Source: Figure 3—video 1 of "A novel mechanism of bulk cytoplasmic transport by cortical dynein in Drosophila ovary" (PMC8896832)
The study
The authors ask how cytoplasmic contents get from nurse cells to the oocyte in the Drosophila ovary. Nurse cells are sister cells joined to the oocyte by cytoplasmic bridges called ring canals. The study examines the parts played by microtubules and the motor dynein.

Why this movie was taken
It images an organelle and microtubules simultaneously at one nurse cell-oocyte ring canal in a live egg chamber; no knockdown is mentioned. Left panel: mitochondria (Mito-MoxMaple3, not photoconverted) and the ring canal (GFP-Pav), shown together in grey. Right panel: microtubules (EMTB-3XTagRFP, a microtubule-binding domain), also grey. After the title card, the caption indicates a whole egg chamber view (scale bar 50 µm) and a zoomed ring canal (scale bar 10 µm). A clock in seconds is printed and reads 300 sec in the last frame; the frame interval and egg chamber stage are not given. The seen frames do not label which side is the oocyte.

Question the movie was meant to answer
How do mitochondria and microtubules behave relative to each other at the ring canal when imaged at the same time?

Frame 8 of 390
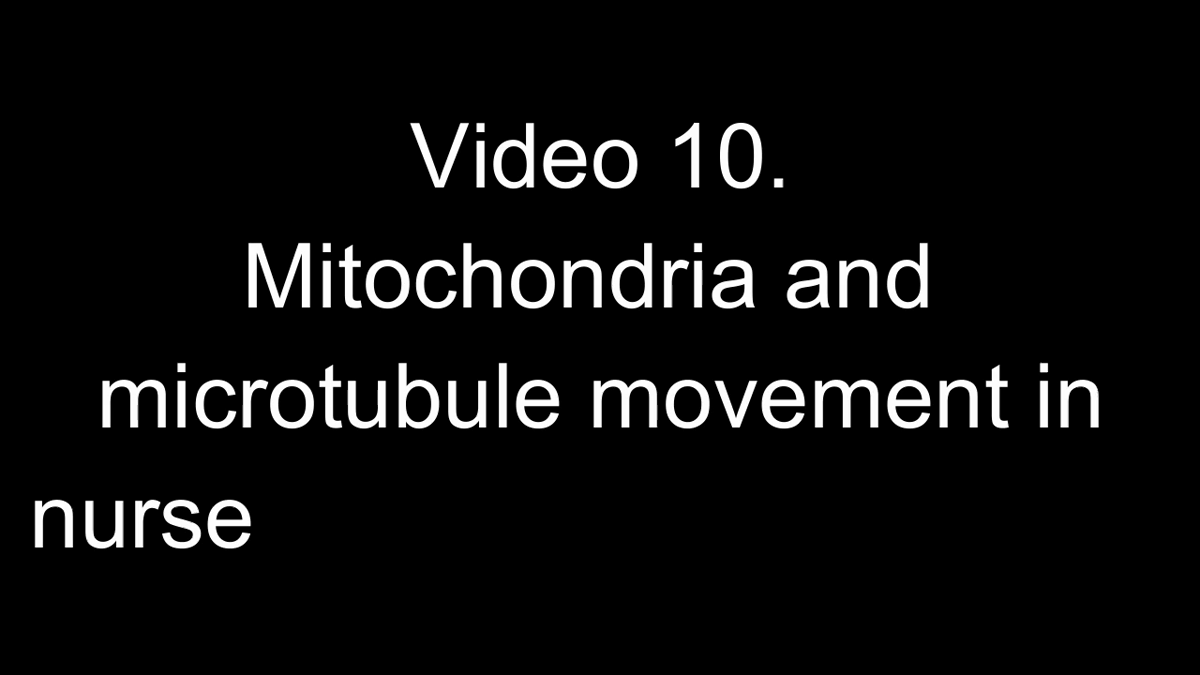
The Drosophila egg chamber is a germline cyst in which fifteen nurse cells feed one oocyte. All sixteen cells descend from a single founder by incomplete divisions and stay joined by ring canals, the stabilised remains of cytokinetic furrows. The kinesin-6 family protein Pavarotti sits on these canals, so GFP-Pav marks the gateway. Nurse cells make mitochondria, RNA and protein, which must pass through it because the oocyte itself is largely transcriptionally quiet.

In the classical view, dynein walks cargo along microtubules that pass through the canals, and later nurse-cell contraction squeezes out the remaining cytoplasm. Dynein held at the cell cortex could instead slide whole microtubules, and moving filaments might drag neighbouring cytoplasm with them. Filming mitochondria alongside EMTB-labelled microtubules can help separate these ideas: organelles running along stationary tracks would favour cargo transport, whereas both moving together would suggest bulk flow or carriage. Co-movement alone would not show which drives the other, and EMTB reports filament position, not motor activity.

The frame is still a title card announcing mitochondrial and microtubule movement, with no cells in view, so the state of the chamber, the canal and any transport through it cannot yet be judged.

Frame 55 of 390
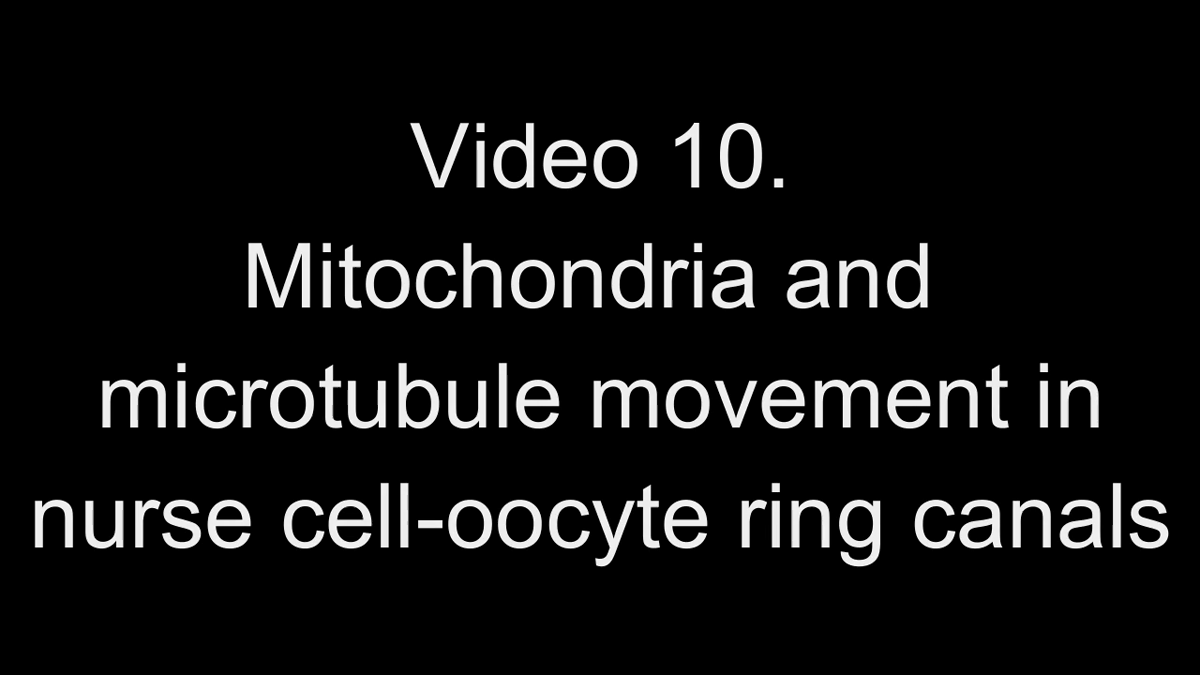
No cell, mitochondrion or microtubule has come into view yet, so this interval says nothing about transport itself. The completed title does settle where to look: the canals joining nurse cells to the oocyte, rather than those joining one nurse cell to another.

That choice matters biologically. Of the fifteen nurse cells, only four connect directly to the oocyte, so whatever the other eleven contribute must pass through sister cells and finally through one of these four openings. Material crossing here has reached its destination, whereas movement between two nurse cells would be only a relay step. When the canal appears, the first things to establish are which side is the oocyte and whether mitochondria and EMTB-labelled filaments both cross toward it, at similar speeds. Until then, neither carriage by moving microtubules nor travel along fixed tracks is favoured.

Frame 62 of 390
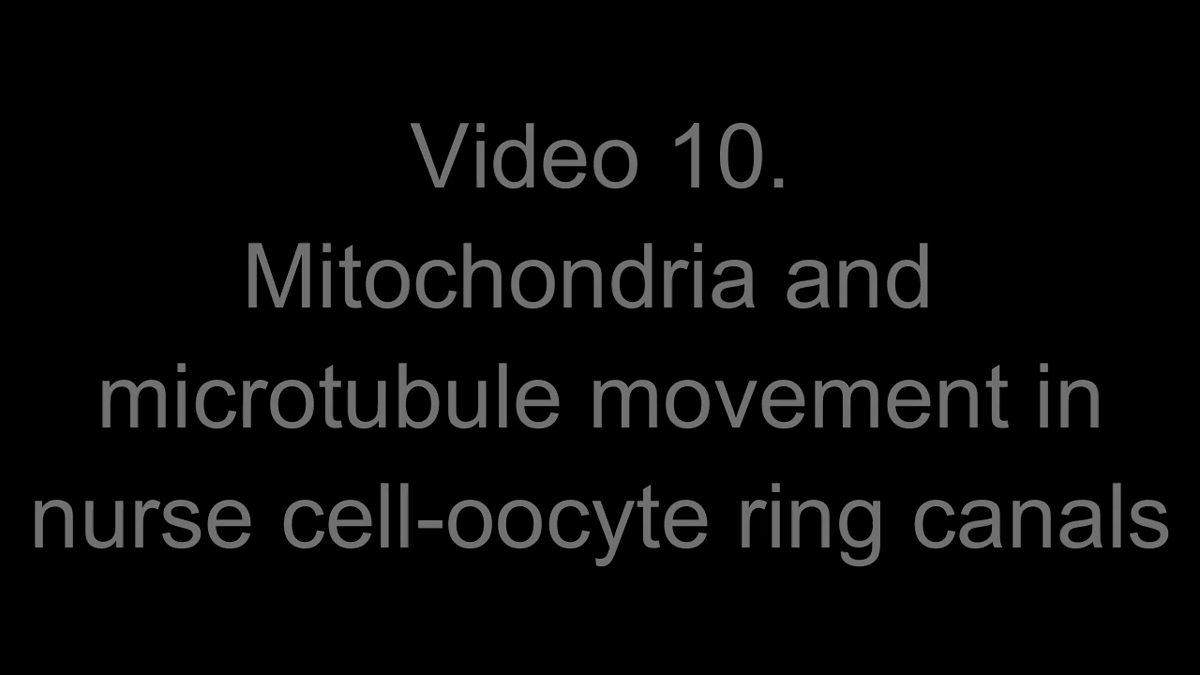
The egg chamber is still out of view: the title card is only fading, so mitochondria, microtubules and the ring canal have revealed nothing new, and the dimming is an edit rather than any loss of fluorescence from GFP-Pav, Mito-MoxMaple3 or EMTB. The question of fixed tracks versus moving filaments stays open.

One point will matter once the cells appear. Because the mitochondrial reporter and GFP-Pav share a panel, they must be told apart by form and behaviour: the canal should hold its place as a stable rim or pair of edges, while mitochondria should appear as smaller bodies that can shift relative to it. That steady rim would also serve as a reference, since a drift of the whole chamber would carry the canal along, whereas real transport would move organelles or filaments past it.

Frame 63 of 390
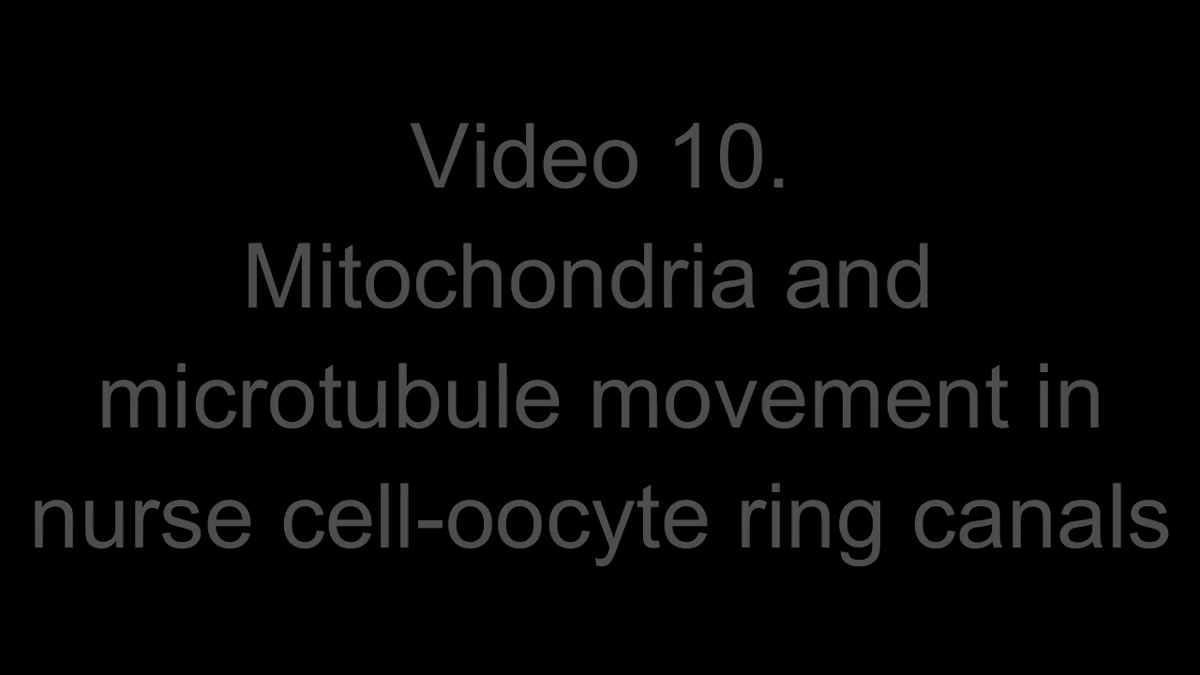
The egg chamber is still hidden behind the fading title, so neither the mitochondria nor the microtubules have done anything we can see, and the choice between fixed tracks and moving filaments is no further along.

One limit on the coming comparison is worth holding in mind. EMTB binds along the whole microtubule lattice, so a densely and evenly coated bundle can look motionless even while its filaments slide lengthwise. Sliding would show best where a filament end, a bend or an isolated segment passes the canal rim. Mitochondria are discrete bodies and their displacement is easier to follow. A mitochondrion crossing beside an apparently still bundle would therefore not, by itself, prove that the microtubules are stationary tracks.

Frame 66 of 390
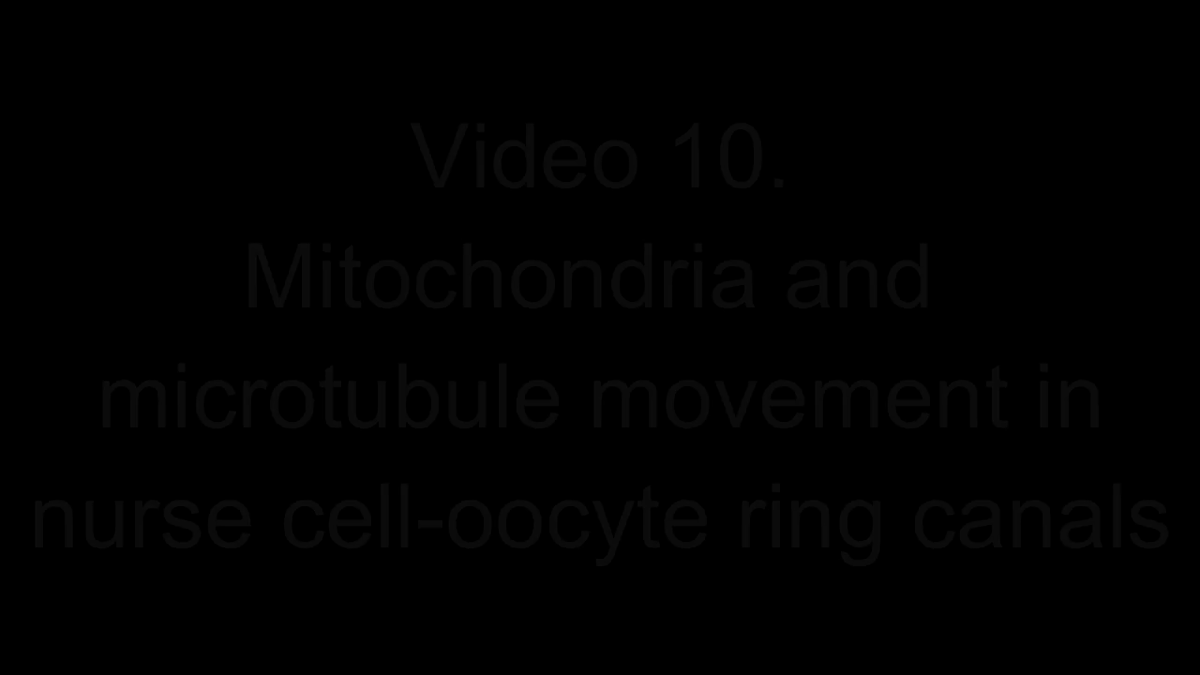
The nurse cells, oocyte and ring canal are still out of view, because only the last trace of the title remains. This interval therefore adds no evidence on whether mitochondria travel along fixed microtubules or move together with them.

When the whole chamber appears, its anatomy should help show which side of the canal is the oocyte, since no label does. In egg chambers generally, the oocyte lies at the posterior end and the nurse cells are anterior to it. Nurse cells also have large polyploid nuclei, which should appear as broad areas empty of both mitochondria and EMTB-labelled filaments. Only with that orientation can movement through the canal be read as delivery to the oocyte or return to a nurse cell.

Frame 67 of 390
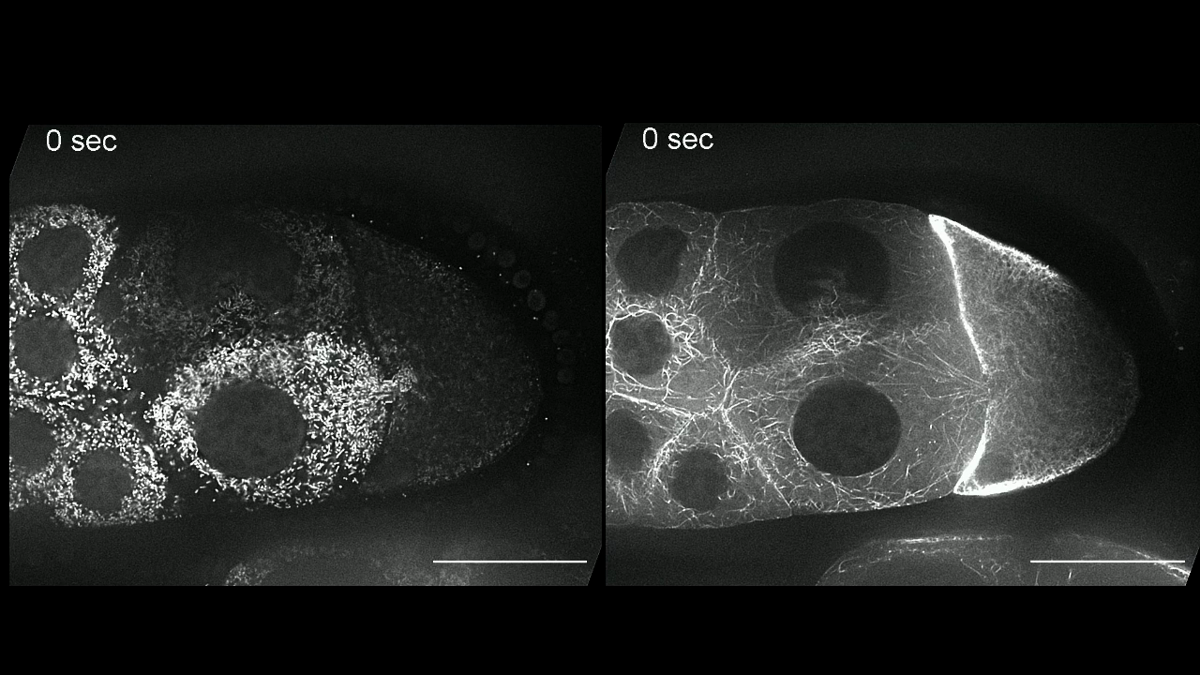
The egg chamber is now visible and settles the orientation. The oocyte is the tapered posterior cell, and the nurse cells with large round nuclei lie anterior to it. The nurse cells are still bulky, so this is probably mid-oogenesis, before the final contraction that empties them.

One nurse cell is packed with mitochondria, and they crowd toward its border with the oocyte. A small cluster extends past that border, as expected if mitochondria use the canal there. EMTB shows nurse-cell microtubules fanning in toward the same spot, where the dense microtubule layer along the oocyte's anterior cortex is interrupted. Both candidate players are therefore at one gateway, but this 0 s view shows no motion, so tracks versus carriage stays open.

The oocyte's mitochondrial signal is much weaker than that nurse cell's. Since another nurse cell is also dim, reporter level or focal depth may contribute, so dimness need not mean few mitochondria.

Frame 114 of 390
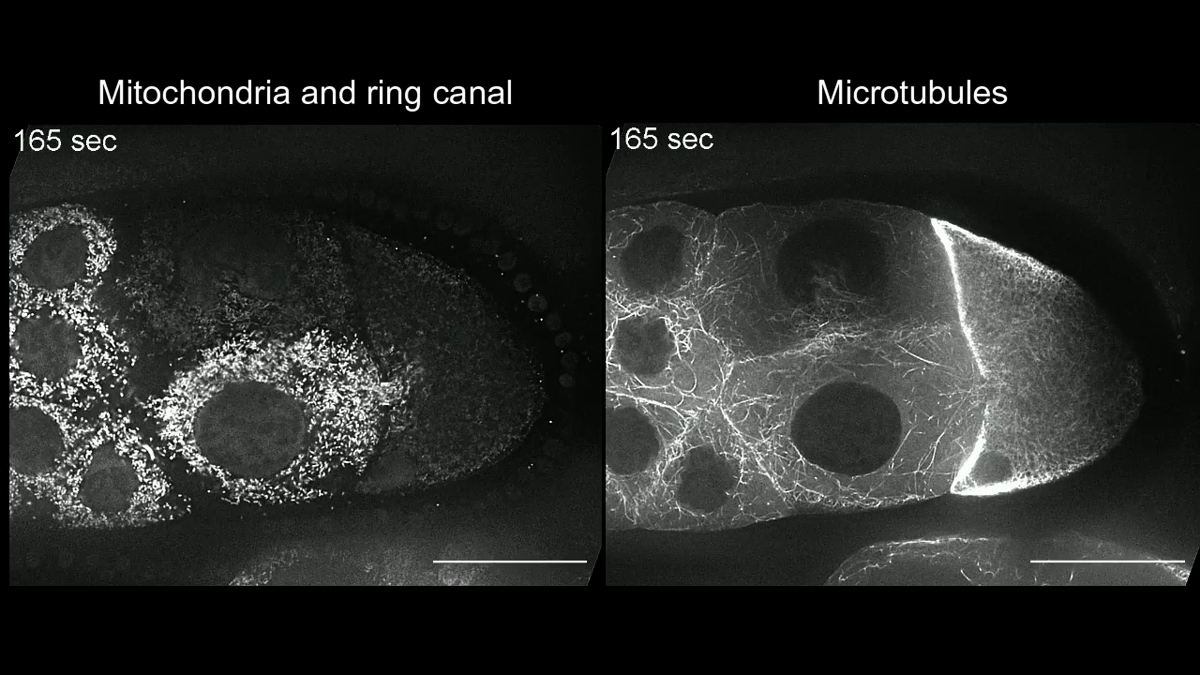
The nurse cell keeps its mitochondria crowded at the oocyte border over 165 s, and the cluster beyond that border persists, without visibly emptying the cell. This fits continuing passage through the canal, but individual mitochondria cannot be followed across at this scale, so net delivery remains unproven.

Nurse-cell microtubules are not a fixed scaffold: filaments between the nuclei change their bends and arrangement while the cell outlines largely hold, and the fan toward the canal becomes sparser. Sliding, bending or turnover could do this. The gap in the oocyte's anterior microtubule layer stays open.

The oocyte nucleus sits at one anterior corner, already visible at 0 s as a disc largely free of microtubules, and it holds its place. Its signal in the panel shared by mitochondria and GFP-Pav rises by about a quarter while the ooplasm around it hardly changes. From other work, the nucleus occupies this corner once its migration is complete, by stage 7 [PMC10814754], supporting the earlier staging. Mobile microtubules make carriage plausible, but coupling to mitochondria is not yet shown.

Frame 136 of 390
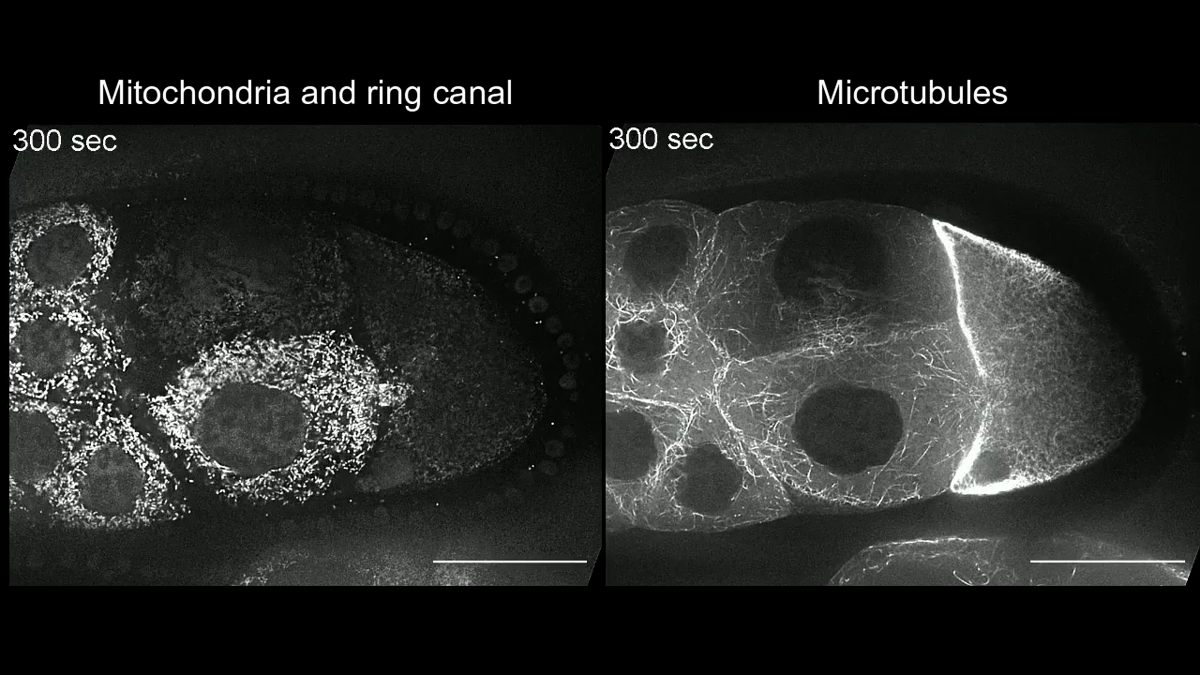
The nurse cell keeps a dense store of mitochondria at its gateway to the oocyte through 300 s. Its mitochondria change arrangement around a nearly stationary nucleus, while those just past the border draw into a compact cluster, the shape expected where organelles emerge from a narrow canal. The oocyte beyond stays dim, with no spreading front of bright mitochondria, so delivery is slow, quickly diluted or out of plane, and net transfer remains unproven.

Nurse-cell microtubules keep rearranging, and a long tract sharpens along the border between the two large nurse cells. The gap in the oocyte's anterior microtubule layer, about 6 µm wide until roughly 210 s, narrows to 4–5 µm, with finer filaments from its two edges curving around the cluster. The canal probably has not closed, because mitochondria still occupy it; local microtubule rearrangement or a slight focal shift could narrow the gap. The oocyte nucleus keeps its outline, so its rising signal is not by itself evidence of a new plane. Both components are mobile, but coupling must be judged close to the canal itself.

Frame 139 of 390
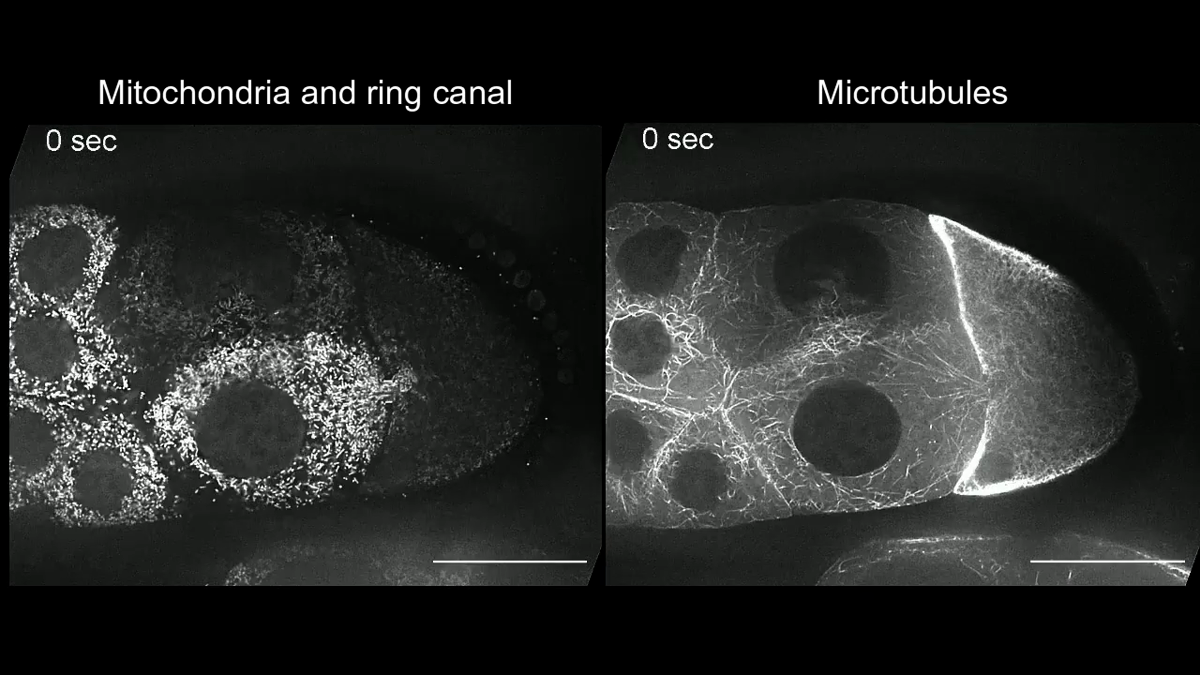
The egg chamber has not reversed its transport: the clock is back at 0 s, so the replay has restarted and the differences here are those between the end and the start of the same five minutes.

Set side by side, the two ends show long, straight nurse-cell microtubules converging on the gap in the oocyte's anterior microtubule layer at 0 s, and mostly shorter filaments radiating from it at 300 s, while mitochondria occupy the gateway at both times. Organelles staying there does not therefore require the same filament array throughout, though a focal shift could hide some filaments.

The oocyte's mitochondrial signal is nearly equal at the two ends, so any delivery in five minutes is too small, too diluted or too deep to register as a brighter ooplasm. Nuclei behave differently: those of the oocyte and the bright nurse cell are about a third to a half brighter at 300 s, although they contain no mitochondria and the ooplasm and the area outside the chamber barely change. A uniform rise in background or display scaling does not explain that. GFP-Pav inside nuclei is a possible source, but this shared panel cannot show it.

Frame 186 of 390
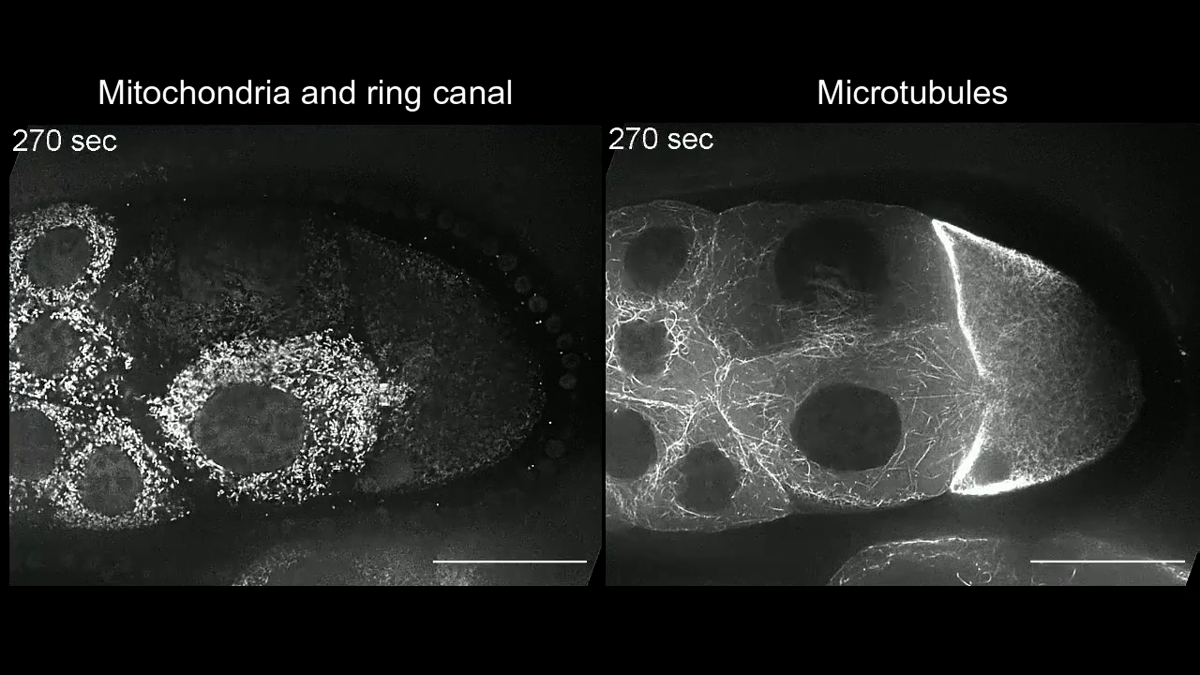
The nurse cells keep their contents in motion around fixed gateways, and this pass, a replay of the same five minutes, adds a useful reference. A small bright arc persists where a small nurse cell meets the mitochondria-rich one, changing little while neighbouring mitochondria rearrange, then shortens and fades between about 250 and 270 s. It is probably a GFP-Pav-marked ring canal seen edge-on, so the reshuffling is not simply drift of the chamber, though it sits at a nurse cell-nurse cell relay, not the oocyte gateway. Its late fading suggests that this part of the chamber tilts or shifts slightly out of the optical section.

The small cell's nucleus changes from rounded to pointed on the side toward that canal by 90 s, then rounds up again by about 250 s. Cytoplasmic forces could deform it reversibly, but a shifting optical section could too.

At the oocyte, mitochondria still occupy the gateway at 270 s, and shorter microtubules still converge there. Co-movement remains unresolved at this scale.

